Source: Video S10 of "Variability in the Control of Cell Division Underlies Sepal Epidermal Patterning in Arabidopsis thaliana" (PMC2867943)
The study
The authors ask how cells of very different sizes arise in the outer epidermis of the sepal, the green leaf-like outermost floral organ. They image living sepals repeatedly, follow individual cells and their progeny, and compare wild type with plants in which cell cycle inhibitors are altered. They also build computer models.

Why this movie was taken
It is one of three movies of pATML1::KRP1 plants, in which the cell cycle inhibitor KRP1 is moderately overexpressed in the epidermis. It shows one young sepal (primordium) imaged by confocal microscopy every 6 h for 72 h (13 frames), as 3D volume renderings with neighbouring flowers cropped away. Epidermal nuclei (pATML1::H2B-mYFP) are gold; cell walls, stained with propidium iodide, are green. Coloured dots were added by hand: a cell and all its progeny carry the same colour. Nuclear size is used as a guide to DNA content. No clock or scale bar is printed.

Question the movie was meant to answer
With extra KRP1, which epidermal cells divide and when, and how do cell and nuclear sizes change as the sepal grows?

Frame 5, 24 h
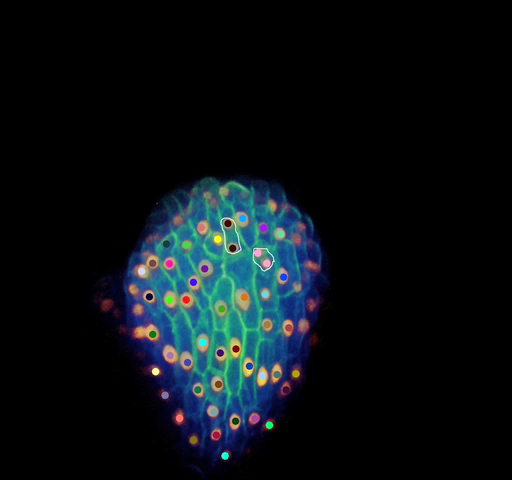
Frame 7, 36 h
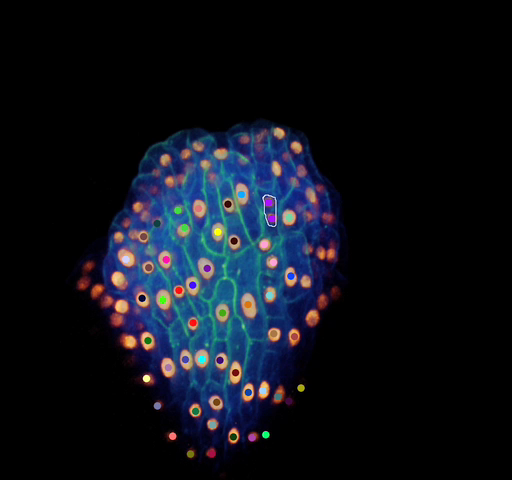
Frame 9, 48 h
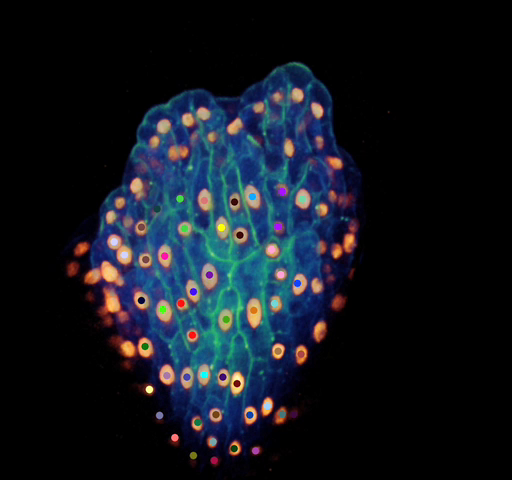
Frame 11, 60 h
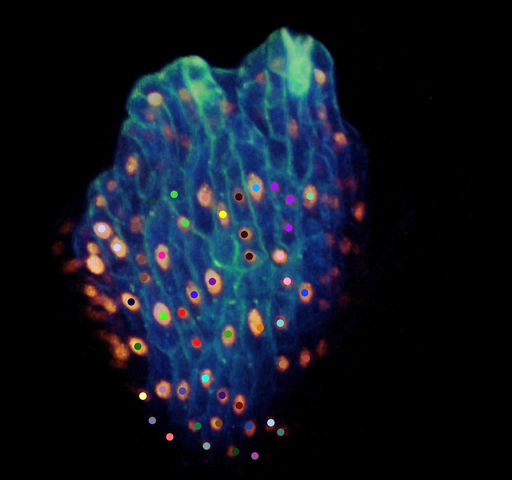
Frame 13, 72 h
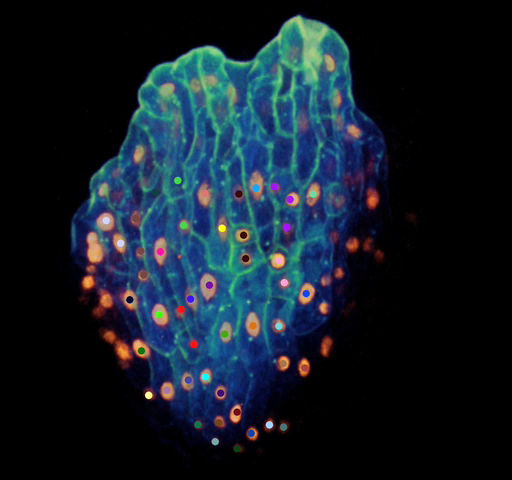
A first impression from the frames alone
Mirror-image second divisions leave a round, bright cell between its sister and its aunt in both lineages. Seen: in the central lineage the basal daughter divides by 54 h; in the lateral lineage the apical daughter divides. In both, the new cell lying next to the undivided aunt is the one that has a rounder, brighter H2B-mYFP nucleus by 66-72 h. The fate-like difference therefore follows position inside the clone, not the tip-base axis. Known: amplifying asymmetric divisions in the stomatal lineage often place the self-renewing cell inside its own clone. Inference: a stomatal-like polarity programme may still run under extra KRP1 and may account for why only these cells cycle again. Two lineages are too few to exclude chance.

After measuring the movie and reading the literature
Bright daughter's position looks like chance
In two of the three sepal cell families that clearly divided twice, the new cell beside its undivided aunt ended up with the brighter nucleus, but the third did the opposite and families that divided only once are just as unequal, so no position rule is supported.

What counts against the claim comes first. It says the near cell, beside the undivided aunt, is the bright one in both twice-divided lineages. This sepal has three such lineages in the tracked set, and the rule holds in two. The left-out brown clone runs the other way: near/far ratio 0.81 and 0.72 at 66 and 72 h, staying below 1 when dot positions are shifted. It is less clean, on the dim flank with dots coloured like nuclei, and one earlier segmentation gave the opposite sign at 72 h.

The two cited clones are not equal in strength. Purple is clear: median ratio 2.30 at 72 h, never under 1.63 with shifted dots, while neighbouring giants do not brighten in step. Central is weak: 1.15 at 66 h, range 0.84-1.66, then 1.45 at 72 h. Red and white sisters, which divided once, differ by 1.49 and 1.24 at 72 h, so central is within ordinary spread. Pink, also once-divided, reaches 2.80, and green about six-fold, though depth near the tip may exaggerate green. Unequal sisters therefore need no second division and no aunt. Rounder nuclei appear in both near cells at 66 h but not in purple at 72 h.

Other movies give no repeat. The tracked cells in S9 divide once; S11 gives two dim triplets with mixed signs; the wild-type movies S1 and S2 were opened but not scored. In Figure S1, by eye, the stomatal precursor sits inside in one of three scorable brown-lineage divisions.

Seen: sister nuclei that differ in brightness and size. Untested: their identity, DNA content and any polarity. The likeliest cause is that some are ordinary stomatal precursors: upper pink lies in a rounded wall, and near purple looks small. A daughter in S phase or an early endocycle is a serious alternative. No clone in question makes guard cells by 72 h.

The source paper already reports that both tracked divisions in its KRP1 movie S9 form guard cells and that stomatal divisions are asymmetric; its KRP1 figures 4-7 and model figure 8 do not plot daughter position. Inward-spiral meristemoid divisions are textbook. What remains is 2 of 3 clones in one sepal, which chance gives half the time. Reporter imaging of many clones would be needed to find a bias.

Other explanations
1. Polarity programme putting the self-renewing daughter inside its clone. For: central, purple; inward-spiral meristemoid divisions are established. Against: brown reversed; pink and green unequal with no aunt; in wild-type Fig. S1 the two first brown-lineage meristemoid divisions put the guard-cell precursor outside, a third inside (my reading). About 8% as a consistent rule; a weak bias cannot be tested with 3 clones.
2. One daughter in S phase, G2 or an early endocycle. For: purple near area is 2.2 times its sister's; most KRP1 cells endoreduplicate. Against: nuclei still smaller and rounder than giants (areas 178 and 181 v 253-269 px; giant axis ratios 1.65-1.81). About 25% as the main cause, and compatible with a guard mother cell in G2.
3. Depth, focus, rendering, dot overlay. For: single-view renderings, central sign flips with 2-px dot shifts at frame 12 (0.84-1.66), dim green upper cell near the tip. Against for purple: neighbours do not brighten in step and the ratio stays above 1.17 under jitter at frames 12-13. About 30% for central, 10% for purple.
4. Wrong links at 48-54 h: mothers and daughters match in position in all three. Under 10%.

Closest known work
Nearest: PMC2867943 (source; passages and figures opened). Same: guard-cell-forming divisions under KRP1 (S9) and unequal meristemoid divisions in wild-type sepals. Different: no position analysis of S10. What is left as new is only a count of 2 of 3 clones, which chance explains.
PMC8133662 (passages opened): review; meristemoids divide asymmetrically one to three times in an inward spiral, then round up as guard mother cells. General, not KRP1 sepals.
PMC8512303 (passages opened): BASL and sister asymmetry in cotyledons; either the small daughter (amplifying) or the large one (spacing) may divide again.
PMC10881030 (passages opened): size threshold for stomatal commitment; leaf/cotyledon.
PMC11914061, PMC5333958: search openings only; ground-cell division, giant-cell fate.

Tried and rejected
Threshold segmentation: dot mask merges with brown nuclei; it gave the one brown result favouring the near cell, and far slightly above near for central total signal at frame 12 (19 v 18). First red/green sister ratios: dot finder missed the dots; redone by dot colour in a check. S11 triplets: green at frame 10 near 52 v far 41 by mean (supports the rule) but 128 v 137 by 90th percentile; pink 13 v 19 (against); later frames too dim. S1 and S2 frames: not scored; dense, with no attempt at triplet measurement. Green lineage of Fig. S1: both daughters look about equally near the aunt, not scored. Frame 10 ratios not relied on for central, purple and brown: hand-drawn white outlines contaminate the red channel.

